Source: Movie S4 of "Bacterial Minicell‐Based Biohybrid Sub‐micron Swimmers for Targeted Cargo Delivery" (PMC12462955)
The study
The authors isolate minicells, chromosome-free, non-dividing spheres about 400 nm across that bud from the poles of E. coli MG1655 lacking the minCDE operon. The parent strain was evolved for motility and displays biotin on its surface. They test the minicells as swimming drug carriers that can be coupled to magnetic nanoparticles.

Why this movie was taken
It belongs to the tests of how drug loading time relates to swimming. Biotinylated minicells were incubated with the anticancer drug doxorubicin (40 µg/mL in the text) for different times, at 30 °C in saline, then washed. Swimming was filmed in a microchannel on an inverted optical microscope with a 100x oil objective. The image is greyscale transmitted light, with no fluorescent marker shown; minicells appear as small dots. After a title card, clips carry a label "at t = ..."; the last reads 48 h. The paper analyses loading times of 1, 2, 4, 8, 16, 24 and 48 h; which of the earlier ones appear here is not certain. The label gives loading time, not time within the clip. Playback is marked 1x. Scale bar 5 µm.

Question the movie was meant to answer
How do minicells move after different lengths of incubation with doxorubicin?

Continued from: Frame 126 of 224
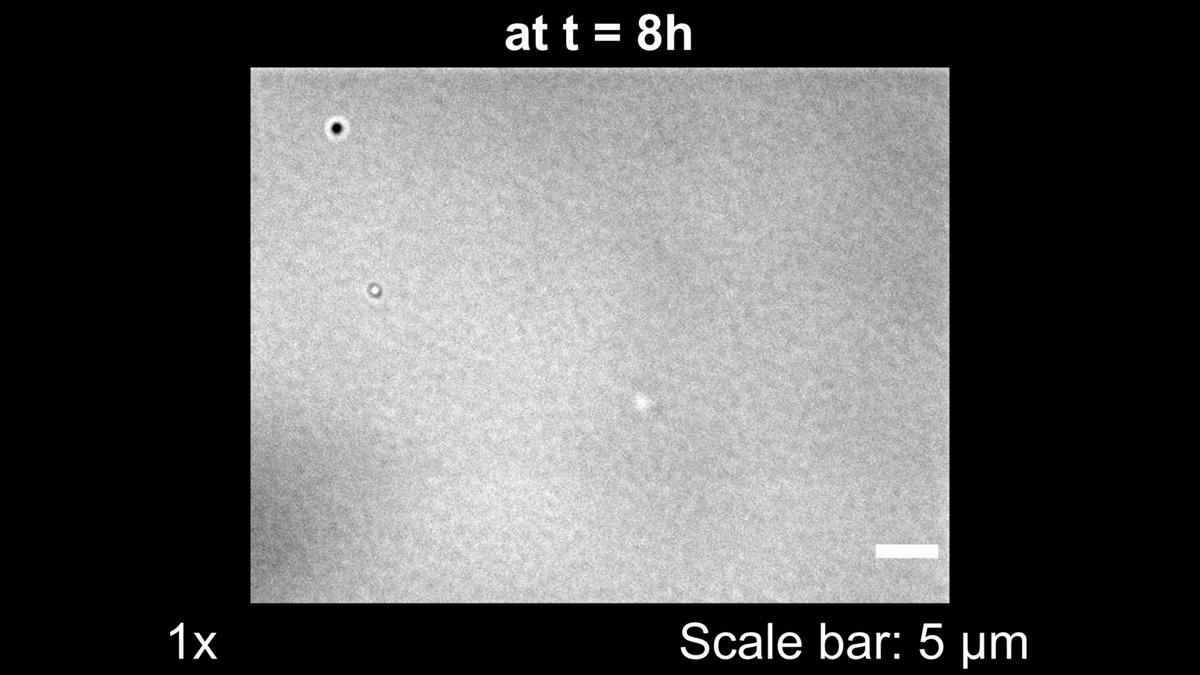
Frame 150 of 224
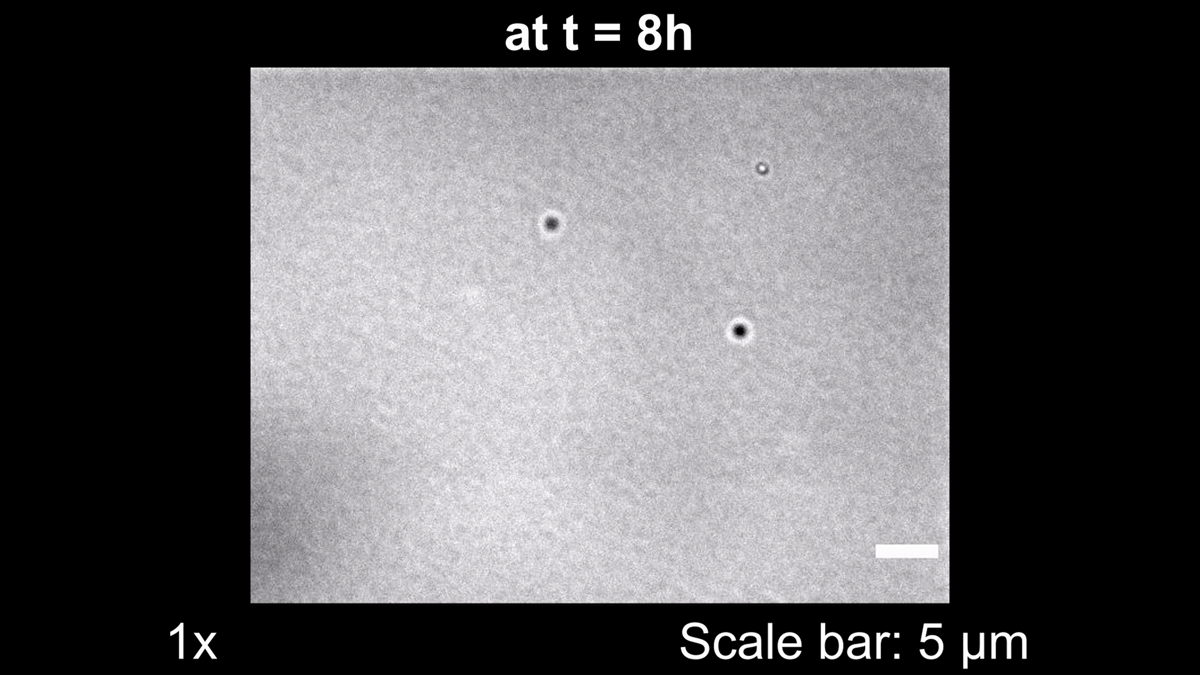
At least two minicells probably still swim after eight hours with doxorubicin, so their inherited motors and envelopes seem to have lasted despite little chance of making replacement proteins. The dark one covers about 36 µm on a gently bending path, far beyond what diffusion would give. It moves some 1.6 to 3 µm per frame for the first half, almost stops for a few frames, sets off again briefly, then lingers. Its focus hardly changes, so a dive out of the focal plane does not explain the stall; a motor pause or a loosened flagellar bundle could. Another, from the upper edge, travels about 13 µm mostly downward at an even pace that never falters, so the halt is not shared by every cell.

Flow is harder to dismiss here than in earlier clips. The bright-centred minicell and the blurred one also shift rightward, by about 8 and 13 µm, and stop advancing late in the clip as they fade from focus. A further one, from the upper right, moves down and right before wandering back nearly 3 µm. A weak rightward drift that fades could contribute to all of these, but the steady downward swimmer barely shares it. Propulsion on top of some drift therefore seems likeliest, so the dark minicell's pace should not be read as pure swimming speed.

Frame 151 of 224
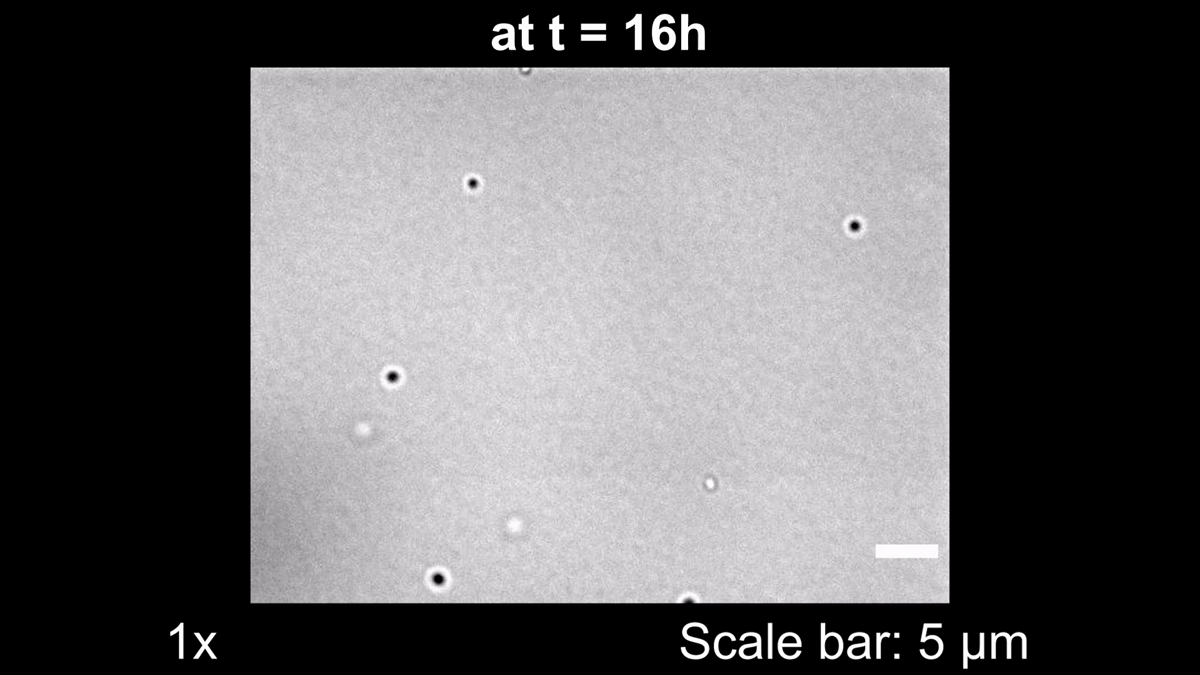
Sixteen hours into doxorubicin loading, fuel supply probably matters more than drug entry. E. coli starved in buffer can keep swimming for hours by respiring stored material, but a minicell is poorly built for this. Reserves scale with volume and proton leak with membrane area, and a 400 nm sphere has roughly two to three times the surface per volume of a typical E. coli rod. Any drug-induced leak would drain it faster still, so sustained swimming here would imply a tight inner membrane and frugal metabolism.

Seven minicells are in full view, and two more dots are cut off by the upper and lower edges. They lie apart, and the four dark ones are compact with no evident swelling or clumping, so long exposure has not visibly wrecked their envelopes. The bright and blurred ones probably sit at other depths. The higher count than at 8 h comes from a new sample and does not show better survival. Motility at 16 h is still unknown.

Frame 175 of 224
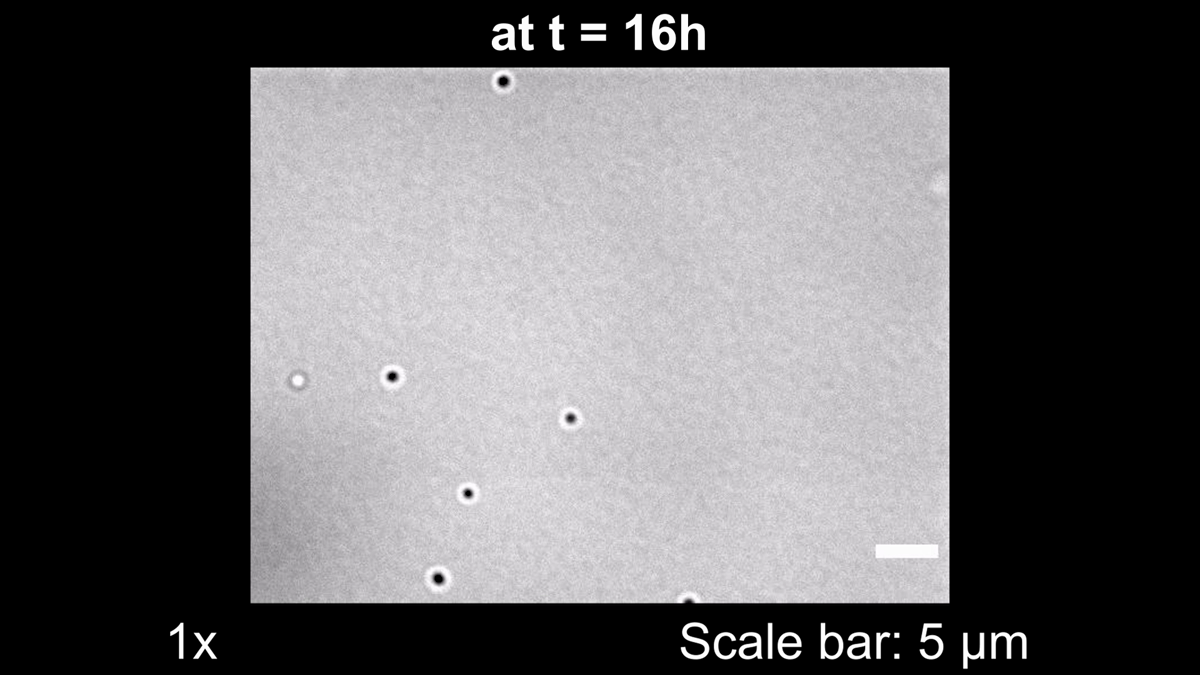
At least five minicells swim after sixteen hours of loading, so their inherited motors and inner membranes still support enough proton-motive force for propulsion. My concern that their small reserves might be spent is not borne out in these cells. One sweeps about 38 µm to the lower left, another about 34 µm leftward and slightly upward, and a third about 20 µm mostly downward. Two blurred minicells also travel steadily, one upward before veering right and the other downward and out of view. These divergent headings rule out a single current, and the longest paths are no shorter than at 2 or 4 h.

Each swimmer holds a fairly even pace of roughly 1 to 1.7 µm per frame, without the long stall of the dark minicell at 8 h. Their pace fluctuates independently, apart from one moment when all jump about twice as far at once, which looks like a skipped frame and not a motor response. Sustained, even propulsion implies that the motors are not sputtering on a nearly spent supply, at least over this short view.

Three dark dots never move and are probably stuck to the glass. The one near the upper edge drifts only about 2 µm overall, consistent with Brownian motion.

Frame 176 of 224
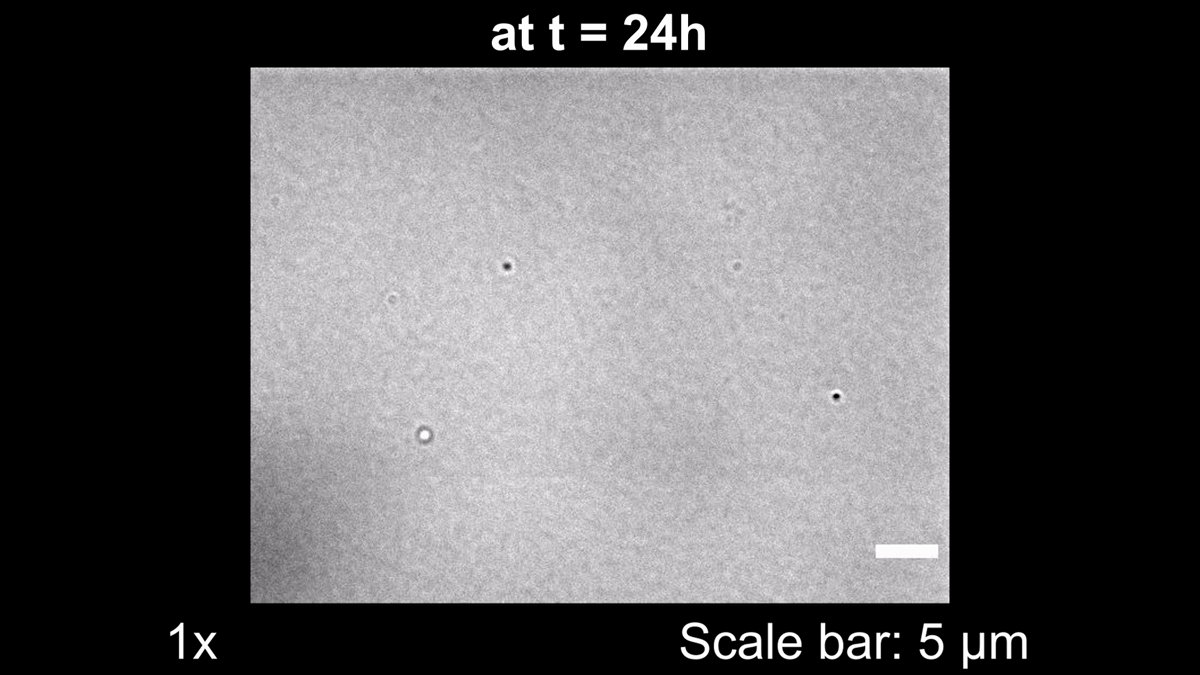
Twenty-four hours into doxorubicin loading, envelope integrity joins energy as a limit on swimming. Minicells probably can no longer replace worn envelope proteins or make flagellin to regrow a filament broken during washing. If the inner membrane leaks, proton-motive force collapses and the motors stop; if it ruptures, cytoplasm escapes and the body becomes a pale ghost, because its contrast comes from dense contents.

Three minicells are distinct and separate, two dark and one bright-centred, so these probably retain their cytoplasm, and none is swollen or clumped. Several much fainter dots could be ghosts, membrane fragments, debris or intact minicells away from focus. The dark bodies look smaller and less strongly haloed than those at 16 h, but different focus or natural size variation explains this as well as shrinkage does.

This is a new sample, so the 16 h swimmers have not been lost. Motility at 24 h is still unknown.

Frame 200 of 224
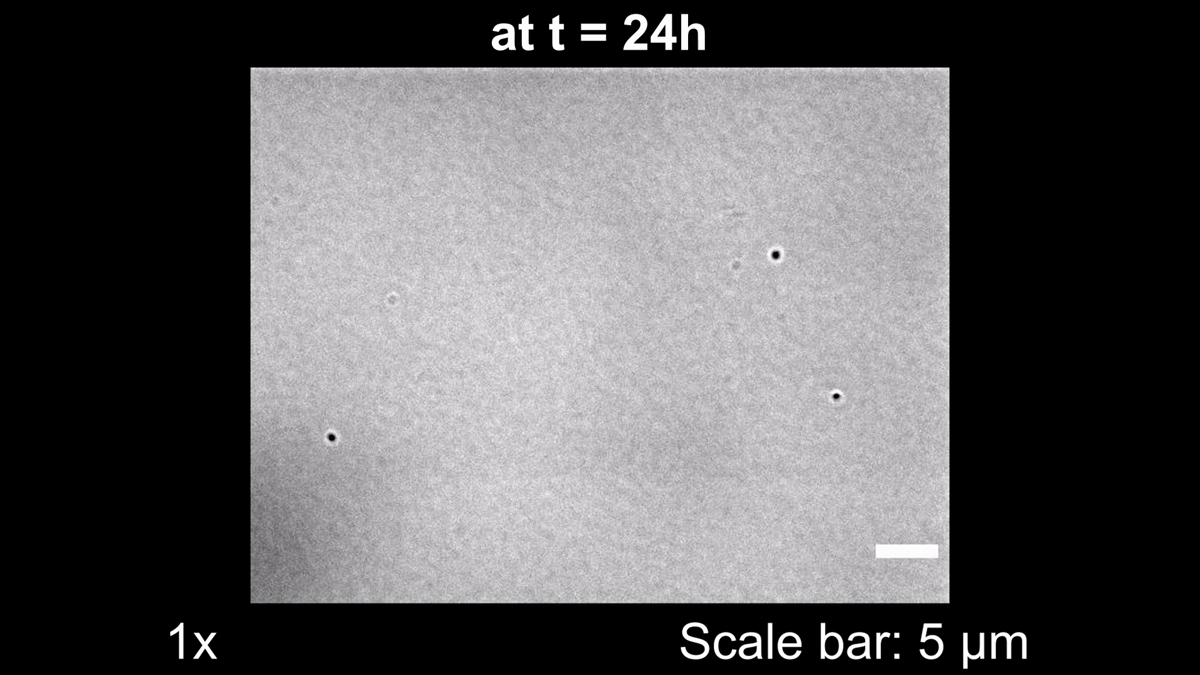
Two minicells still swim after 24 hours with doxorubicin, so their inner membranes must be tight enough to hold a usable proton-motive force, and their original motors and filaments still work. They first move side by side toward the upper right, which could suggest drift, but then part. The upper one arcs rightward for about 23 µm in all, while the lower one turns back after roughly 7 µm and runs about 12 µm to the lower left. A single current cannot explain opposite headings; the reversal, which happens almost within one frame, could come from a motor switch or a steering bundle that loosened and re-formed.

The upper minicell goes from dark to bright and back to dark, now with a stronger halo, so focus explains its earlier small look better than shrinkage does. The right-hand dark minicell never moves and is probably stuck. The faint dots also stay fixed, making debris or attached ghosts likelier than freely suspended minicells. Both swimmers move at about 1 µm per frame or a little less, toward the slow end of the earlier range, but two cells cannot show a slowing or whether the motile fraction has fallen.

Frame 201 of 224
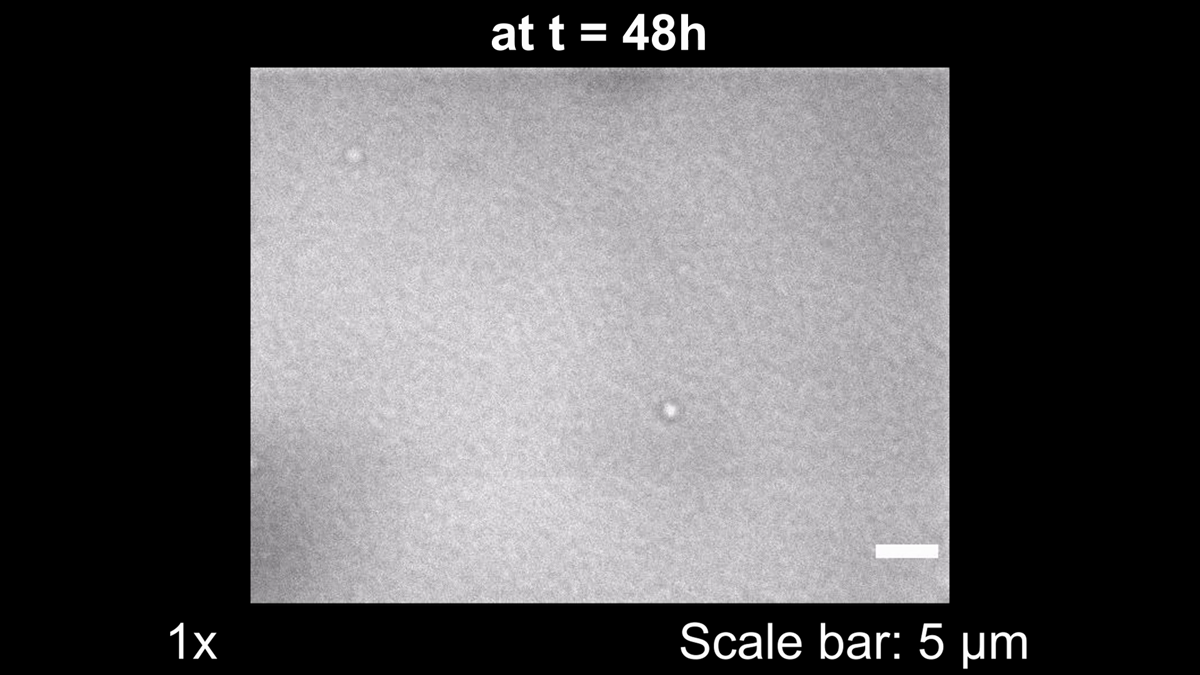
Forty-eight hours into doxorubicin loading, the minicells have reached the longest test of whether leftover energy can keep the motors assembled as well as turning. In E. coli, stator units leave the motor when proton-motive force collapses and can rejoin when it returns, so a short energy lapse may be reversible but a lasting one would mean arrest. A starved cell can also run ATP synthase backwards, spending ATP to pump protons. Against this, a body this small has little drag, so even weak thrust could still move it.

Only two minicells are distinct, both bright-centred and far apart, with a faint dot at the left edge that may be another. They are probably away from the focal plane in which minicells look dark, so their brightness does not mark them as ghosts, and swelling cannot be judged well. This is a new sample, so the low count does not show death or lysis. Motility at 48 h is still unknown.

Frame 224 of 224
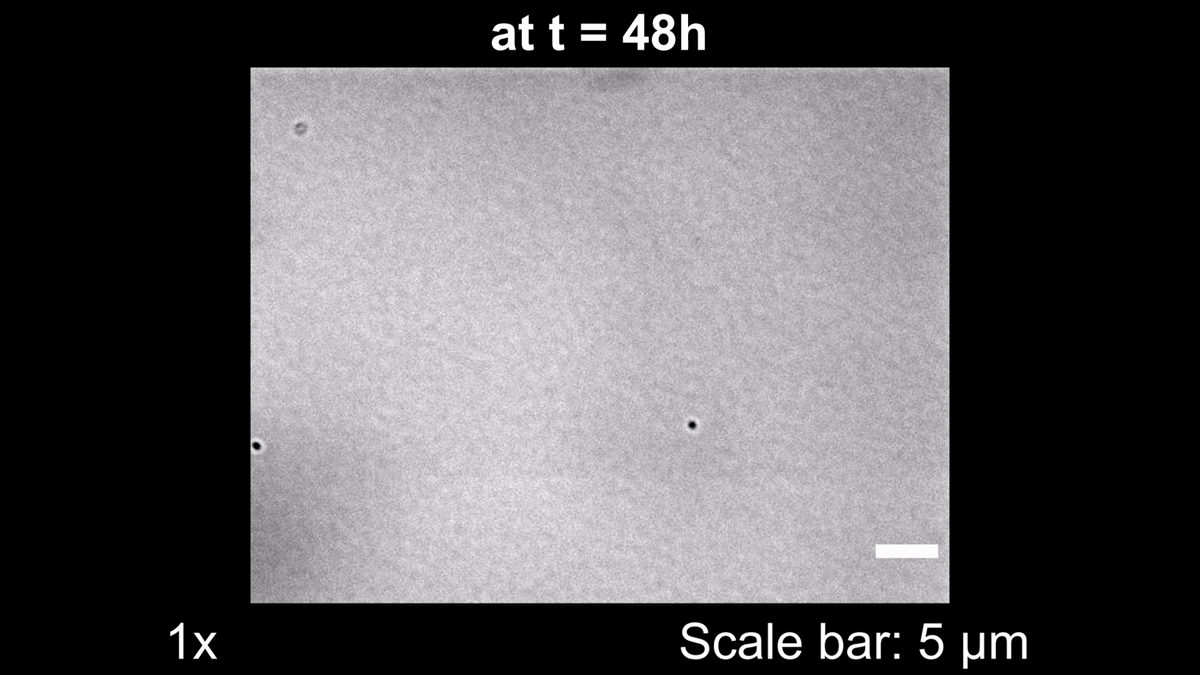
None of the minicells in view makes a sustained run after 48 hours with doxorubicin, unlike the two that did at 24 hours. The upper-left one ends about 5 µm from its start, after wandering, a turning stretch of roughly 4 µm and more wandering. It strays about 3 µm over eight frames, against little over 1 µm for its neighbours, so weak or intermittent propulsion seems likelier than diffusion alone. The central one ends only about 2 µm away, and the left-edge one, now confirmed as a minicell, stays within about 2 µm; Brownian motion explains both. A fourth, very faint dot above the central minicell also wanders a few micrometres before fading from focus.

Their bodies stay compact and turn dark as focus changes, so they probably retain dense cytoplasm and have lost effective swimming without bursting. They darken together at first, probably a focus adjustment, but later change independently, as suspended bodies moving in depth would.

Exhausted fuel, lost proton-motive force or broken filaments could each leave intact minicells drifting. Some may never have had flagella. So few cells cannot establish a population-wide loss, nor separate drug damage from ageing.

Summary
A minicell swims on what it inherited: the proton gradient across its inner membrane turns flagellar motors, and it probably cannot replace worn proteins because it lacks a chromosome. Doxorubicin could strain this supply through efflux cost, disturbed respiration or membrane leak, though the movie measures neither drug uptake nor membrane potential.

At 0 h at least eleven minicells made directed runs on opposing headings, up to about 37 µm, while one only jiggled. At least four swam at 1 and at 2 h and five at 4 h, beside others that jiggled or stayed put. At 8 h at least two probably swam, one for about 36 µm with a stall, although drift may have contributed. At 16 h at least five swam evenly, with paths up to 38 µm, and at 24 h two swam and separated. At 48 h none made a sustained run; one may have been weakly propelled. The bodies stayed compact and dense in focus, so effective motility was lacking without evident bursting. Clips are separate samples, so individual decline was never followed.

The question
The movie answers this partly. Directed swimming persists after 1, 2 and 4 h of loading (frames 51–125), probably at 8 h (126–150), and clearly at 16 h (151–175) and 24 h (176–200), compared with the 0 h baseline (25–49). At 48 h (201–224) movement looks mainly Brownian, with weak propulsion of one minicell likely. There is no steady slowing through 16 h: the fastest at 4 h approach the fastest at 0 h, and the longest 16 h paths match those at 0 h. The two 24 h swimmers are toward the slow end. However, each clip holds few minicells, absolute frame timing is unknown, and no unloaded, age-matched control appears. Speed trends, motile fractions and drug damage versus ageing therefore remain unresolved. Ageing alone need not stop minicells by 48 h: in other work they stayed motile for over four days, but slowed, at 18 °C with daily glucose [PMC12203475], unlike the saline used here.

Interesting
First, some minicells reverse or pause and then run again (1, 4, 8 and 24 h); one at 4 h retraces its path twice. They may have inherited chemotaxis proteins that switch the motor, and other E. coli minicells do keep the parental chemotactic strategy [PMC12203475]. Confidence is moderate, because rotational diffusion or a loosened bundle could also turn them. Labelling flagella and comparing minicells from a *cheY* deletion parent would test this.

Second, swimmers and non-swimmers share a clip already at 0 h, and again later. Uneven inheritance of flagella could set motility before drug acts; in other minicell strains, producing more flagella went with a larger motile fraction [PMC12203475]. I am confident of the mixture but only moderately of its cause, since some still dots may be stuck or debris. Tracking minicells with stained filaments would relate flagellar number to speed.

Third, the 48 h minicells look dense yet do not make sustained runs, and one may still push feebly, suggesting energy loss may precede envelope rupture. Confidence is low with so few cells. A membrane-potential dye, filament staining and refeeding an oxidizable carbon source, with and without doxorubicin, would separate reversible exhaustion from leak or broken flagella.

